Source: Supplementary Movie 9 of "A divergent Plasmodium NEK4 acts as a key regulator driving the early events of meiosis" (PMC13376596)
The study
The authors work with the rodent malaria parasite Plasmodium berghei. After fertilisation the round zygote begins meiosis and, over about 24 h, develops into an elongated, motile ookinete. They tag NEK4 with GFP, delete its gene in another line, and compare cells by live imaging, expansion and electron microscopy, and molecular profiling.

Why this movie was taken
It is a magnified view of representative live zygotes from Supplementary Movie 8, of the PbNEK4-GFP line, which serves as the control for the nek4 knockout filmed in Movies 10 and 11. Filming is at 4 h post-activation (hpa) of the gametocytes. Blue is Hoechst, a DNA stain marking the nucleus; the cells themselves are in greyscale. The line carries NEK4-GFP, but no green signal is evident in the two frames checked. Single panel with two whole cells side by side and parts of neighbours. The clock (mm:ss) counts from the start of observation, 00:00 to 01:30; playback is 20x real speed. Scale bar 5 µm.

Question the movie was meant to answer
How does the nucleus of each control zygote behave over this period, in position and shape within the cell?

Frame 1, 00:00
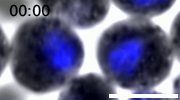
These are *Plasmodium berghei* zygotes, each formed when a male gamete fertilised a female gamete. Known biology is that the two haploid genomes combine, the DNA replicates to about 4C within the first few hours, and meiosis proceeds inside an intact nuclear envelope. The cell then builds an apical end and a microtubule-supported pellicle, elongating into the motile ookinete that crosses the mosquito midgut. NEK4 is a kinase required in this window; without it, zygotes fail to replicate their DNA fully or form ookinetes. The movie tests how the nucleus behaves in cells with working NEK4-GFP, giving a baseline for the knockout.

At 4 hpa both whole zygotes are still round, about 5 µm across, with no clear apical protrusion, so ookinete elongation is not yet evident. Their nuclei, however, are neither round nor central. In one zygote the Hoechst-stained DNA forms an oblong about 3 µm long, off-centre and brighter at one end; its neighbour's is wedge-shaped with a tapered corner. Such shapes suggest a nucleus under directional force, probably from microtubules attached at an organising centre on the envelope, as in the meiotic "horsetail" nucleus of fission yeast. Uneven chromatin packing or a tilted nucleus could look similar, and one frame cannot show movement.

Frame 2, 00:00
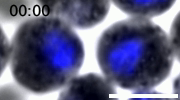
Neither zygote has visibly changed: both nuclei keep the same off-centre position and the same oblong and wedge outlines, and the cytoplasmic granules beside the wedge-shaped nucleus are in the same places. The clock still reads 00:00, so essentially no biological time has passed. This stillness therefore does not show that the nuclei are anchored, and it neither supports nor weakens the idea that microtubules are pulling on them. The test will be whether the nuclei shift or deform relative to their own cell borders over the next seconds.

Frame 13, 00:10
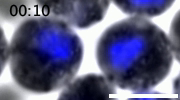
Both nuclei move within ten seconds while their cells stay round and in place, so the zygotes seem to be actively pushing or pulling on them. In the zygote with the oblong nucleus, the DNA shifts about 0.6 µm and turns by roughly 25° with its length and width almost unchanged, carrying its brighter end away from the place it held near the cell edge. Next door the DNA moves about 0.25 µm, and the wedge loses its lower bulge to become a slanted bar with a straighter flank, still tapering toward the same corner.

The faster move is about 3.5 µm per minute, probably too fast for passive drift of so large an organelle in crowded cytoplasm. It is of the same order as the fission yeast horsetail nucleus, which dynein pulls along microtubules with its leading edge moving at about 6 µm per minute (PMC4831013). A comparable motor is a guess here. The two nuclei move differently, which argues against stage drift, and in the neighbour the broad cytoplasmic texture does not turn with the nucleus, which argues against its whole contents rotating in plane. Local flow or a tilting nucleus could still contribute. Return strokes would favour repeated pulling.

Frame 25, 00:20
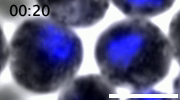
Both nuclei keep moving inside round zygotes, so the forces on them appear to persist beyond the first ten seconds. The dimmer end of the oblong nucleus extends toward the cell border, and the DNA mass lengthens slightly, from about 2.9 to 3.1 µm, and turns back by roughly 15° so that it lies along that edge. This partly reverses its earlier turn, but it is a small adjustment rather than a clear return stroke. In the neighbour, the whole DNA mass moves about 0.3 µm, continuing in much the same sense around the cell centre, and its broad, blunt base gives way to a narrow, fainter point.

A point like this at the trailing end could be a pull at one spot on the nuclear envelope, probably through attached microtubules. Electron microscopy of developing ookinetes has found straight nuclear tails, one of them shown to contain a single microtubule (PMC12822446), but whether this point is such a tail is a guess. It could equally be a thinner part of a tilting nucleus. Cytoplasmic granules rearrange again and a bordering cell changes its outline, so cytoplasmic flow remains possible. With one view every ten seconds, fast strokes in between would be missed.

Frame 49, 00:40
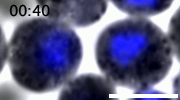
The oblong nucleus makes a clear return move in this interval, which fits shifting forces better than steady drift. It first moves about 0.25 µm, slightly inward from the nearby cell border. Over the next ten seconds it swings by roughly 55° and moves about 0.6 µm along the cell, undoing most of the shift it had built up since the start. One reversal is not yet a repeated stroke.

Its Hoechst signal also becomes dimmer and more diffuse while its neighbour's stays bright, so this nucleus has probably tilted or moved out of focus rather than lost DNA. The neighbour's nucleus almost stops from 00:20 to 00:30, moving only about 0.02 µm with its tapered end still present, while granules around it keep rearranging. It then moves about 0.2 µm further around the cell centre and broadens into a heart shape, with a notch between two lobes and the taper below. Because the two nuclei pause and move at different times, each is probably driven within its own cell. Uneven forces on a deformable envelope could produce the heart, with microtubule motors as a plausible source, but an irregular nucleus tilting to expose a new face remains a serious alternative.

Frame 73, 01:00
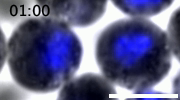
The oblong nucleus makes a second, smaller return stroke, which strengthens the case for shifting forces in these zygotes. By 00:50 its DNA has moved about 0.35 µm back along the cell. By 01:00 it has returned by a similar distance, now longer and slightly narrower and about 0.2 µm farther out toward the cell border than at 00:40. Its Hoechst signal also sharpens and brightens again, supporting the earlier view that it had tilted or left focus rather than lost DNA.

In the neighbour, the nucleus shifts about 0.4 µm in the first ten seconds, carrying it nearly 30° further around the cell centre, and then only about 0.1 µm. So it again moves and then nearly pauses. The heart becomes a slanted bar with a faint tail, then the two lobes and notch reappear, one lobe dimmer. That recovery suggests the notch may be a lasting feature of the chromatin seen as the nucleus rocks, not only a momentary dent.

Microtubule motors could drive such movement. Both cell borders briefly become more angular and granules rearrange, but the neighbour's broad cytoplasmic texture does not turn with its nucleus, so in-plane rotation of the whole contents is an unlikely cause.

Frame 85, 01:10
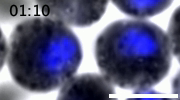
Both nuclei turn within their zygotes in this interval, so the forces on them seem to produce torque as well as displacement. The oblong nucleus swings a little under 30° while its centre stays nearly still: one end moves toward the nearby cell border and the other inward. Opposing or off-centre pulls on the envelope could do this, probably through microtubules and motors, though neither is visible here.

In the neighbour, the DNA makes its largest move so far, about 0.55 µm, which carries it roughly 30° further around the cell centre and outward. It changes from a two-lobed heart into a dome, and the flatter flank facing the cell interior turns by a similar 35° in the same sense, as rotation would predict. The notch is gone, which weakens the suggestion that it is a lasting chromatin feature, unless it has turned out of view.

Both cells stay round and in place, which argues against stage drift. The broad cytoplasmic texture around the neighbour's nucleus also keeps its orientation while the nucleus swings, so the nucleus seems to move through the cytoplasm rather than being carried by a cell that turns in the plane of view. A roll about another axis would escape this test.

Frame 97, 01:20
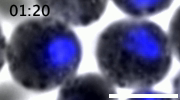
The nuclei keep turning and changing shape, and the first zygote now gives the clearest hint of turning out of the image plane. Its oblong DNA, close to 3 µm long ten seconds ago, becomes a compact, nearly round mass a little over 2 µm across, shortening without losing width, while its centre moves only about 0.2 µm toward the nearby cell border. The Hoechst signal also becomes brighter at its core, as expected if an elongated nucleus is now seen nearly end-on with more DNA stacked along the light path. Its even look is partly a display limit, because the signal is saturated there. Elastic rounding after a pull is released could look similar, and only depth information would separate the two.

In the neighbour, the dome becomes a slanted bar as the DNA moves about 0.4 µm, mostly around the cell centre and only slightly toward the border, and its flatter flank tilts by a matching 20° or so. The nucleus therefore turns as it travels, keeping the same side toward the cell interior. Turning may explain more of the earlier shape changes than envelope deformation. Microtubule-based motors remain a plausible source of torque. The cytoplasmic texture does not turn with this nucleus, so it is probably not being carried by rotating cell contents.

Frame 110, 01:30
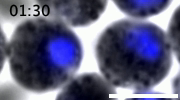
Both nuclei nearly pause in this final interval. The first moves about 0.05 µm and the neighbour about 0.1 µm, against up to 0.6 µm in faster intervals. For the neighbour this is its third slow interval, after 00:20 to 00:30 and 00:50 to 01:00, so its movement does appear intermittent. The compact nucleus stays near its cell border and becomes slightly smaller and rounder, with no rebound to its earlier oblong. In the neighbour, the inner end of the slanted bar dims while the end nearer the border stays bright, which could reflect a small tilt or uneven chromatin packing.

Granules still rearrange clearly in both cells while the nuclei hardly move. Their jostling thus goes on whether or not the nucleus travels, and weakens the idea that the earlier nuclear motion simply followed the cytoplasm.

Over 90 seconds, these control nuclei have stayed off-centre while shifting, turning and changing outline inside round cells. The first ends within about 0.2 µm of where it began, whereas the neighbour's has swept about 140° around its cell centre in one sense. Intermittent microtubule-based pulling fits, but the force source remains unseen; the knockout movies can test whether this mobility needs NEK4.

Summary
At 4 hpa these *Plasmodium berghei* zygotes are in the early meiotic window. Known work describes DNA replication and meiosis inside an intact envelope, followed by ookinete elongation. Both cells here remain round, about 5.5 µm across, for 90 s, but their DNA does not stay still.

In the first zygote, the oblong nucleus shifts by 00:10, swings back and becomes diffuse by 00:40, makes a second smaller excursion and return by 01:00, and turns further by 01:10. It then appears compact near the cell border from 01:20 to 01:30. Its path adds up to about 2.6-2.8 µm, yet it ends within about 0.2 µm of its start.

The neighbour's nucleus follows a path of about 2.3 µm and ends about 1.7 µm from its start. It sweeps roughly 140° around the cell centre in one sense, changing from wedge to heart (00:40), dome (01:10) and slanted bar (01:30). It nearly stops three times (00:20 to 00:30, 00:50 to 01:00, 01:20 to 01:30), so its movement is intermittent.

Microtubule motors pulling on the envelope could drive this, as dynein does in fission yeast, but none is labelled here. In the companion film of zygotes carrying the GFP-tagged dynein heavy chain DHC3 at 5 hpa, bright spots sit at the nuclear edge. That fits such a motor but does not test it.

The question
The movie answers this largely for these two cells. Control nuclei change position, orientation and outline within seconds while the cells stay round and in place. Comparing 00:00 with 00:10, and 00:40 with 01:10, shows this in both zygotes.

The first nucleus wobbles on one side of its cell, with reversals by 00:40 and by 01:00. The second moves progressively around the cell centre (00:00, 00:40, 01:10, 01:30). In its fastest intervals the cytoplasmic texture does not turn with it, so in-plane rotation of the whole contents is unlikely; a roll about another axis is not excluded.

True deformation is less certain: an irregular nucleus tumbling in one focal plane would also change outline, especially at 01:10 to 01:30.

This movie alone cannot show dependence on NEK4. In the matching magnified knockout view, both nuclei follow paths of only about 1 µm over the same 90 s. The wide fields differ much less, with median paths of about 1.4 µm in controls and 1.3 µm in knockouts. These two control nuclei are among the most mobile in their field, and some cells there may be unfertilised.

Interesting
1. The second nucleus keeps its flatter flank facing roughly toward the cell interior as it moves: from 00:10 on, its position turns by about 115° around the centre and the flank by about 90°. Since the cytoplasm does not turn with it, sliding along the cortex or pulling from a fixed side of the nucleus fits better than rotation of the contents or free tumbling. I am fairly confident of the pattern, but not the cause. Tracking surface beads, granules and the nucleus in 3D would test it, and microtubule or dynein inhibition would test the motor.

2. The two zygotes move differently: one wobbles, the other orbits. They may differ in meiotic stage or microtubule attachment, or simply in orientation to the focal plane. Confidence is low with two cells. Longer 3D imaging with tubulin and kinetochore markers would help.

3. One cell bordering the first zygote keeps a weak, diffuse Hoechst signal throughout. The wider view shows the whole cell with no compact bright nucleus, so its nucleus is not simply outside the frame. It could be an unfertilised or unreplicated female, or have its nucleus out of focus. Confidence is low. Whole-cell DNA quantification with a fertilisation marker would tell.

